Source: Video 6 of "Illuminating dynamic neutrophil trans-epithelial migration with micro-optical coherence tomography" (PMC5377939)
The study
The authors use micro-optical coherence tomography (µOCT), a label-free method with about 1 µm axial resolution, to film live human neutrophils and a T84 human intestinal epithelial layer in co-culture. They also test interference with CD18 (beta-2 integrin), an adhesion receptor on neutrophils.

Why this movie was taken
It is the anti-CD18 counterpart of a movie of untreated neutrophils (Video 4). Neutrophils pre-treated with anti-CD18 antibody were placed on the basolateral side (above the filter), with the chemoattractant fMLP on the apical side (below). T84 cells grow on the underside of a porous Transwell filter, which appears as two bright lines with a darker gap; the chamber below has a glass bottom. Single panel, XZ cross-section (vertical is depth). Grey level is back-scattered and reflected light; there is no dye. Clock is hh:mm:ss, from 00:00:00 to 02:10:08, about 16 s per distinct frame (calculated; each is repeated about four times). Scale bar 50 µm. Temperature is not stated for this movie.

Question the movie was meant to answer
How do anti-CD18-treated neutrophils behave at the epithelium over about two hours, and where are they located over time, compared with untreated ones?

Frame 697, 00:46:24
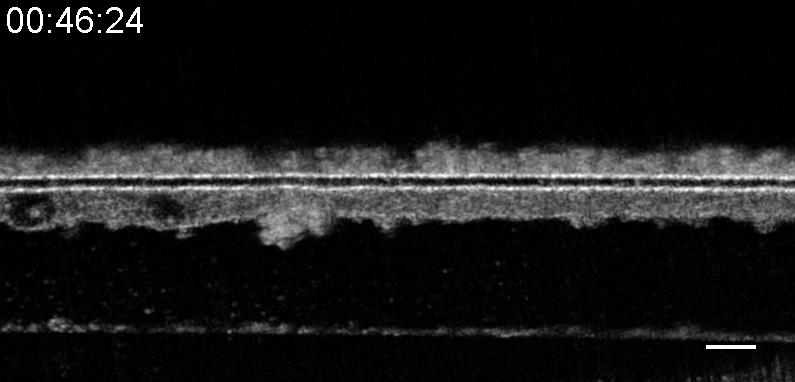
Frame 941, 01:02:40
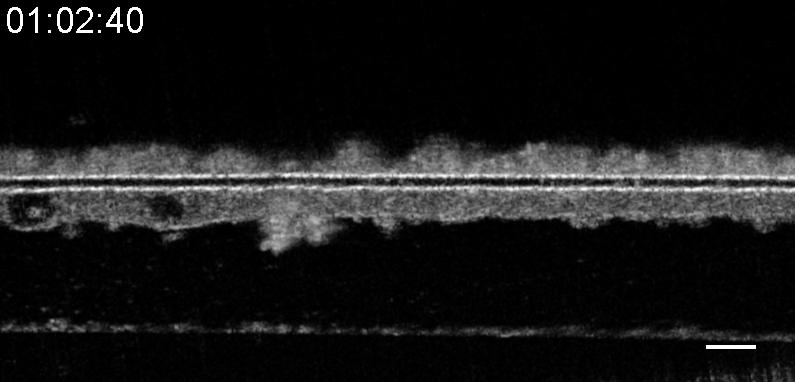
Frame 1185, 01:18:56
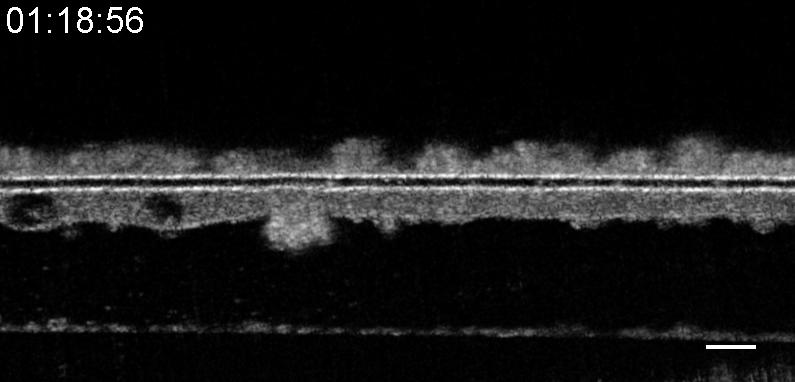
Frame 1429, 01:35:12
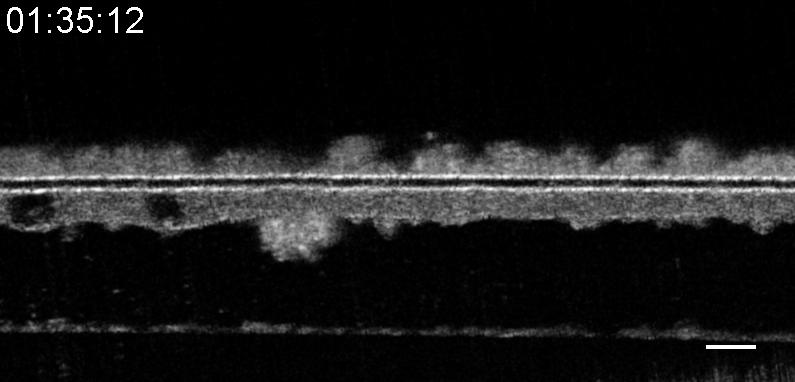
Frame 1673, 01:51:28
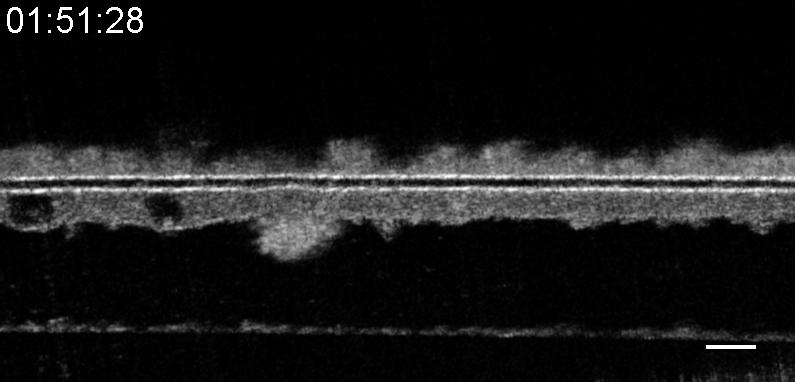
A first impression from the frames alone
Crossing is a self-limiting pulse: the epithelium returns to normal appearance while many neutrophils remain above it. Seen: extra scattering inside the sheet builds from about 10 min, peaks near 36 min and is nearly gone by about 80 min. The sheet keeps its thickness, no gap opens, and most neutrophils are still basolateral. Inference: the site stops admitting cells before the supply runs out. Junctions may reseal, the local fMLP gradient may be flattened or consumed by the apical cluster, receptors may desensitise, or the remaining neighbours may be held in their own mounds. Shading by the cluster could hide sparse late crossing. Why a productive site closes is not addressed by the background.

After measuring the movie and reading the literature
Neutrophils fill, then leave, one gut-layer spot
At the one crossing spot in this movie, neutrophils fill the gut-cell layer for about half an hour and then drain into a hanging clump that keeps growing, so the layer looking normal again does not show that the passage has closed.

Untested first: nothing here measures junctions, leak or gradient, and there is no volume at this site. Closure was therefore not seen, and cannot be excluded.

What is seen is real. At the movie's single crossing site (1 of 1), the T84 sheet brightens from about 10 min, peaks at 35.5 min at 30 grey levels above its neighbour and is within about 4 levels by 80 min. Six of six control windows change by less than 5 levels over the rise. The filter-side half peaks about eight minutes before the apical half, as cells moving down would give. No gap is seen, and sheet thickness beside the site changes by at most 4 px.

The conclusion that the site closes itself is not supported. The hanging cluster grows after 80 min from about 2,090 to 3,220 µm², no slower than in the half hour before, at three thresholds. The microscope looks up through that cluster, and filter lines behind it dim to 0.85; correction restores a modest sheet excess until about 100 min, partly meeting the first reader's own refutation test. Brightness also measures how full the sheet is, and slow late crossing would be lost in the shading error (inference).

A rough balance fits a batch that loads and drains: sheet excess plus cluster area is about flat from 36 to 80 min. The same flatness means little net entry then, so a pause remains possible. The later rise is small without shading correction, and cluster reshaping or out-of-plane cells could feed it.

Why entry slows is unknown. The layer directly above this site nearly halves by 36 min, suggesting local exhaustion, but that did not generalise. In untreated Video 4, five of six sites brighten beyond the controls' range and three of these fade by at least 77%; only one of the three lost its overlying cells (rho −0.26, p 0.62). Mounds also form without fMLP, so the dip may be clumping. Fading with cells still above, at two of three sites, is the best evidence for the first reader's view. Two of nine Video 4 control windows drift by over 10 levels, so those site values are rough.

In Video 7, hanging anti-CD18 clusters enlarge to 100 min and then shrink somewhat. Fig. 6C shows total anti-CD18 migration slowing, not stopping. The paper does not plot occupancy of the sheet. The nearest opened paper, PMC5557980, already describes aggregates moving progressively through epithelium. What is left is one site's filling and emptying curve. Short-interval 3D imaging with a tracer leak, plus fresh neutrophils added after 80 min, would decide whether the site still admits cells.

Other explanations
1. The site actively closes (resealing, gradient loss, desensitisation). For: flat in-plane total at 36–80 min; 2 of 3 decaying Video 4 sites fade with neutrophils still above. Against: cluster grows about 1,100 µm² after 80 min; corrected sheet excess outlasts 80 min. Mechanisms untested. About 0.15.
2. Local supply runs out. For: overlying layer nearly halved by 36 min here and at Video 4 x≈650. Against: 1 of 3 decaying sites, rho −0.26; mounding without fMLP. A possible contributor to the batch's end at this site, unproven.
3. Shading alone. For: lines at 0.85, final level below start. Against: corrected signal still falls from about +31–34 to +2–5; Video 4 sites 370 and 650 decay with line ratio near 1. About 0.05 alone.
4. Crossing moves out of plane, or late growth is reshaping. Not testable at this site; about 0.1.
5. Drift or focus: control windows stay within about ±9 grey. Very unlikely.

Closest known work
PMC5557980 (opened, passages) is nearest: same lab, µOCT of primary airway epithelium; basolateral clusters, 'progressive aggregate movement through the epithelial layer', then apical clusters shedding cells. Same: batch passage. Different: airway cells, no anti-CD18. Left as new: only the time course of sheet filling and emptying at one site, with its order and shading check. PMC5377939 (source, opened): clustered crossing and retention; no per-site sheet occupancy. PMC7406857 (opened, passages): clustered adherent neutrophils, epithelial gaps in infected layers, no TEER change; no site closure test. PMC10077474 (opened, passages): T84/fMLF MPO assays, no per-site course in the passages read. PMC6456621, PMC8437435 (abstracts only): preferred crossing sites in endothelium.

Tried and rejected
Local supply as a general cause: rejected as unsupported (1 of 3 decaying sites; rho −0.26, p 0.62, n = 6). Frame-to-frame correlation for moving cells in the sheet: unusable, since bright outlines raise it and flicker through the cluster lowers it (site line 0.95 to 0.80). Filter-line bump as optical thickness: 0.57 px at 30–40 min, 0.94 at 75–85, 1.10 at 120–130; the late step is within scatter (about 0.2 px), so it does not independently confirm late entry. Video 7 silhouettes: 5,711 px at 80 min, 9,329 at 100, 6,875 at 120; growth then decline in one rendering, qualitative only. Searches for cessation or resealing found no match in open titles and abstracts.

